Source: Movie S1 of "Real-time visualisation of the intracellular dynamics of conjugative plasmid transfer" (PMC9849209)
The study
The authors use live-cell microscopy to follow transfer of the F plasmid from donor to recipient Escherichia coli K12 cells, including its conversion from single- to double-stranded DNA and the production of plasmid-encoded proteins.

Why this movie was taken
It follows proteins encoded in the leading region, the part of the plasmid that enters the recipient first. Donors and recipients are mixed in a microfluidic chamber in M9-casamino acids medium at 37 °C. Five panels, left to right, show F plasmids with a different gene fused to sfGFP: SsbF, YfjA, YfjB, PsiB, YgeA. Green reports the fusion protein. Red is mCherry-ParB, made only in recipients: diffuse before transfer, it forms a focus on the plasmid's parS site once this is double-stranded. Donors lack mCherry. Phase contrast, red and green are merged; background brightness differs between panels. The printed clock runs from 0 to 95 min over 20 frames (about 5 min apart). A white scale bar is in the last panel; its length is not known here.

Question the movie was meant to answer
In which cells, if any, is each fusion protein seen, and how does its timing relate to the red ParB signal?

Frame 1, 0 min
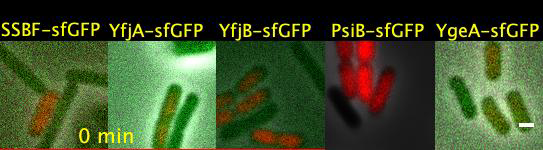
Conjugation is poised to begin here. Donor *E. coli*, lacking mCherry, carry F with one leading-region gene fused to sfGFP, and they lie close to or against recipients that make mCherry-ParB. From other work, the relaxase TraI nicks F at oriT and one strand passes 5′ end first through the type IV secretion system, so the leading region enters first. The recipient then synthesises the complementary strand. Single-stranded promoters such as Frpo, which fold into hairpins, are thought to let host RNA polymerase read leading genes before that conversion is complete. Among the products, SsbF is a single-stranded-DNA-binding protein and PsiB restrains RecA-driven SOS induction; YfjA, YfjB and YgeA are less understood.

The experiment compares two readouts: sfGFP reports when and where each protein accumulates, and a ParB focus reports that parS has become double-stranded.

At 0 min, recipients in all five panels show mCherry-ParB spread through the cytoplasm without a convincing focus, so none shows evidence of double-stranded F. No fusion protein stands out in any recipient. Donors, although they own the genes, are also not clearly above background, most plainly in the PsiB panel, which suggests low expression from resident F; the uneven haze elsewhere could hide weak signal.

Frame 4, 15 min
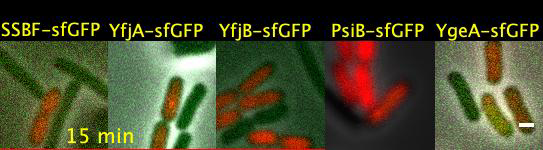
Some recipients have now acquired F and begun making leading-region proteins, while neighbouring donors stay dark although they carry the same genes. In the YgeA panel, the middle recipient shows a ParB focus at 10 min, so parS is already double-stranded there; YgeA-sfGFP rises throughout its cytoplasm in the same frame and is stronger by 15 min. In the PsiB panel, the outermost recipient gains weak but definite PsiB-sfGFP along its whole length at 15 min without a clear focus. That order fits transcription from the incoming single strand, though soft focus and bright diffuse mCherry in this panel could hide a faint focus. sfGFP needs minutes to fold and mature, so synthesis probably began before either signal appeared.

The upper YfjA recipient shows a probable ParB focus from 10 min but no obvious fusion protein yet, perhaps because YfjA is made later or more weakly. SsbF and YfjB recipients remain unconverted. Cells keep growing and dividing, so transfer is occurring in active cells.

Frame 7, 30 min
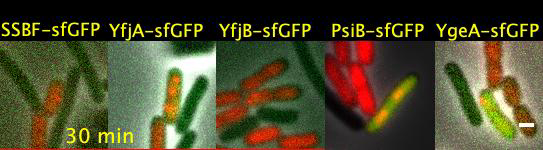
The transconjugants are now building up leading-region proteins, and two of them appear to have replicated the new F. In the PsiB recipient, PsiB-sfGFP at 20 min is well above its first weak appearance at 15 min, and ParB signal now gathers near one pole with a weaker maximum farther along the cell. Two distinct foci stand out at 25 and 30 min as PsiB keeps rising, but this panel also comes into sharper focus at 25 min, so the foci probably formed by 20 min and were only blurred. PsiB therefore leads ParB by about one frame, which still fits early, possibly single-stranded, expression. In the upper YfjA recipient, the ParB focus comes first: YfjA-sfGFP becomes clear only at 25 min, when the focus has become two, well apart. Replication of the double-stranded plasmid followed by F's Sop partitioning probably explains the pairs.

YgeA-sfGFP intensifies in its transconjugant, which keeps one clear focus near a pole. Donors remain at background. SsbF and YfjB recipients grow and divide without clear fusion signal; a brighter ParB patch in one central YfjB recipient at 30 min may be a first focus.

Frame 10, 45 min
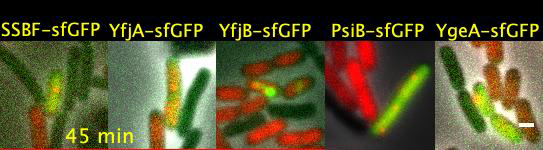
SsbF and YfjB now appear in recipients too, so every panel has at least one transconjugant. SsbF-sfGFP spreads through the cytoplasm of its recipient alongside a ParB focus at 35 min and brightens to 45 min; at this sampling neither signal clearly comes first. The suspected ParB focus in the central YfjB recipient is firmer by 35 min, when faint YfjB-sfGFP already exceeds that of other recipients. YfjB is plainer at 40 min, then collects by 45 min into one intense spot toward the opposite end of the cell from the main ParB signal. YfjB is therefore not simply marking parS; it may bind another site or self-assemble, though the tag could cause clustering. The adjacent recipient, which separated from this cell between 25 and 30 min, also gains weak, patchy YfjB from 35 min, though no ParB focus shows in it. It may have inherited early transcripts or protein, or received DNA of its own.

The PsiB transconjugant elongates and carries three ParB foci from 40 min, consistent with further F replication, while PsiB keeps accumulating. YfjA also rises, more modestly. The YgeA transconjugant constricts and apparently divides, passing YgeA to both daughters; only one has a clear focus. Donors remain dark, so the expression still looks specific to new hosts.

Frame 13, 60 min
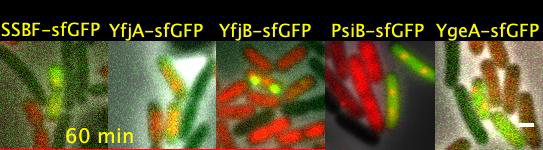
The transconjugants are now passing F and its leading-region proteins to daughter cells. The long PsiB transconjugant constricts at 55 min and has separated by 60 min. Each daughter holds two ParB foci and diffuse PsiB, showing that replicated F was partitioned to both, as expected from Sop-mediated positioning. PsiB has stopped accumulating: its signal summed over the lineage levels off from about 45-50 min. Synthesis has probably slowed, as expected once F is double-stranded and the single-stranded promoters are lost, leaving growth to dilute the protein. The YfjA transconjugant also divides, its daughters bending apart with similar YfjA levels. The SsbF cell constricts near its middle, and by 60 min both halves contain SsbF but only one shows a ParB focus.

YfjB behaves differently: a second spot appears near the opposite end at 50 min, the two lie almost together at 55 min, and by 60 min they are near opposite ends again. Such movement argues against clusters fixed at the poles. ParB signal lies between the spots and partly under them. The sister cell's patchy YfjB stays weak but holds at about twice the level of other recipients, so it is real fusion protein rather than haze. YgeA stays in both daughters, and donors remain dark.

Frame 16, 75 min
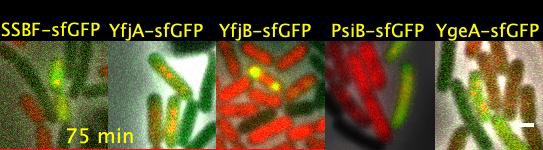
The transconjugants now differ: PsiB and YgeA thin out as if an expression burst has passed, while SsbF keeps accumulating in one daughter. PsiB fades in the elongating daughter almost exactly as its length grows, about 1.3-fold from 60 to 75 min, while its summed signal stays constant. Dilution with little new synthesis or breakdown explains this, although soft focus in this panel blurs the ParB foci and neighbouring mCherry also dims. The sister moves largely out of view.

In the SsbF daughter that carries ParB foci, SsbF gathers at 70 min into one intense spot, with little left elsewhere, while two ParB foci lie to either side of it. By 75 min it is mostly spread again. SsbF may have collected on single-stranded F DNA exposed during plasmid replication, a guess that fits the paired foci. The sister keeps only diffuse SsbF that does not increase.

YfjA holds modestly, and its upper daughter carries several ParB foci, suggesting further F replication. YgeA falls by about a third in both daughters, including the one without a clear focus, which may hold only inherited protein.

YfjB remains in two intense spots. Their overlap with mCherry says less now, because mCherry brightens in every recipient of this panel. A spot at the sister's far pole at 70 min is gone by 75, but weak YfjB persists there. Donors stay dark.

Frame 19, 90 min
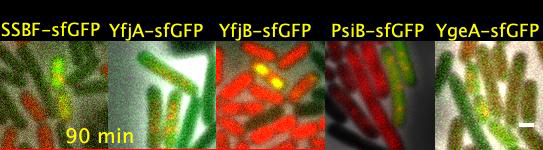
The transconjugants are now maintaining F as a replicating resident plasmid while the early proteins persist or thin out. When the PsiB cells return to sharper focus at 90 min, with what is probably the sister back in view, both carry ParB foci. The longer cell has several along its length, so F was kept through growth, and the earlier blurring of foci was optical. PsiB stays dim despite the better focus; through 85 min its summed signal is still unchanged in a longer cell, which supports dilution after synthesis falls. YfjA also thins in its lengthening upper daughter, moving toward donor level, while the lower sister remains clearly brighter.

YfjB's two spots keep roughly the same spacing and draw slightly closer at 90 min. Both look strongly overlapped by mCherry, but mCherry is now near the top of the display throughout this cell and many of its neighbours, so the overlap cannot show that YfjB sits on F. The spots may follow DNA or be mobile clusters.

SsbF continues to rise in the daughter with ParB foci and slowly declines in its sister, where no focus is seen. Continued production only where F is present is the simplest explanation. The YgeA daughter with foci seems to constrict, with ParB signal in both halves, as YgeA keeps fading. Donors remain near background.

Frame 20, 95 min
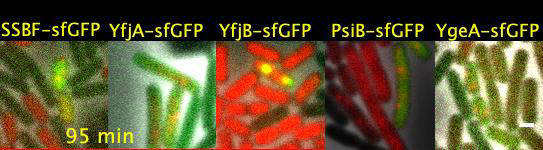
The new hosts end the movie with F established, while YfjB's link to the plasmid remains unresolved. Its two spots move slightly apart again, and one now has a YfjB-only edge on the pole side. Because mCherry fills the rest of this cell to the top of the display, neither that edge nor the overlap tells whether YfjB sits on F DNA; movement between the two fluorescence exposures could also produce the offset.

The long PsiB cell keeps separate ParB foci along its length with only dim PsiB, as expected if F replicates while early protein dilutes. SsbF stays bright in the daughter with ParB foci. YgeA persists at a reduced level, and the YgeA daughter with foci now looks divided, with ParB signal in both new cells. YfjA remains above donors in the lower sister and only slightly so in the longer upper one. A nearby recipient without YfjB finishes dividing.

Across the movie, clear fusion signal arises only in recipients and their descendants, close to the first ParB focus: PsiB probably before, YfjA after, and SsbF, YgeA and probably YfjB with it or within one frame at this sampling.

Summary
In conjugation, F enters the recipient as single-stranded DNA, leading region first, and the recipient then makes the second strand. ParB foci mark double-stranded parS (PMC10085688), while each sfGFP fusion reports accumulated leading-region protein. At 0 min, recipients held diffuse mCherry-ParB and no clear fusion protein. YgeA-sfGFP and a ParB focus were clear together at 10 min. PsiB appeared at 15 min, with ParB foci probably by 20 and sharp at 25. YfjA was clear at 25 min, after a probable focus at 10. SsbF appeared at 35 min with a ParB focus; YfjB was faint by 35 and plain at 40, after a ParB patch at 30 to 35. SsbF, YfjA, PsiB and YgeA spread through the cytoplasm, whereas YfjB gathered into one spot by 45 min and two by 60. Between about 45 and 75 min, the other four transconjugants divided, passing fusion protein to both daughters. Multiple ParB foci show F replicating. PsiB and YgeA then faded strongly and YfjA thinned, while SsbF kept rising in the daughter with ParB foci. Donors stayed dark.

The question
Each of the five fusions becomes clear only in recipients and their descendants, which identifies newly infected cells as the site of strong expression; weak donor expression could be lost in the uneven background. In the paper's companion movie of maintenance and transfer proteins, several donors glow clearly, so dark donors are a feature of these leading genes. Protein transfer through the secretion system, known for SSB and PsiB of a related F plasmid (PMC8406263), could add a little, but dark donors and the long rise in recipients favour new synthesis. This part is answered clearly by 0, 30 and 60 min. Timing is answered partly. PsiB probably precedes its ParB foci (15 against 20 min), YgeA (10 min) and SsbF (35 min) rise with theirs, YfjA follows (10 to 25 min), and YfjB comes with its ParB patch or one frame after (30 to 40 min). The PsiB panel is soft until 20 min, and only about one transconjugant per panel, 5 min sampling, sfGFP maturation and faint foci within diffuse mCherry also limit the order. Expression from single-stranded F therefore fits, but is not proved.

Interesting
SsbF gathers into one spot at 70 min, with two ParB foci on either side, and is mostly diffuse again by 75. Similar spots, with multiple ParB foci, appear in the paper's separate SsbF movie. SsbF may collect on single-stranded DNA during plasmid replication (moderate confidence). Co-image a replisome marker and host Ssb at shorter intervals.

Fusion protein and plasmid part company at division. After the SsbF cell divides, SsbF rises by about 60% from 60 to 95 min in the daughter with ParB foci and falls slightly in its sister, where none is seen. One YgeA daughter, and the weakly YfjB-positive sister of the YfjB cell, also carry protein without a visible focus. They may have inherited protein or transcripts but not F (moderate to low confidence, three lineages). Label F independently of parS and follow sister pairs.

YfjB forms two intense spots that come together at 55 min and separate again, so they are mobile. Their overlap with mCherry is partial at 50 to 70 min and uninformative later, when mCherry nears display saturation. YfjB could bind F or other DNA, or aggregate. Test with a smaller tag and a DNA stain.

PsiB fades while its cell lengthens, yet its summed signal stays constant from 60 to 85 min. This fits a shut-off burst plus dilution, with little breakdown (moderate to good confidence, limited by display scaling and focus). Measure fluorescence per cell in raw images, with translation blocked to test degradation.

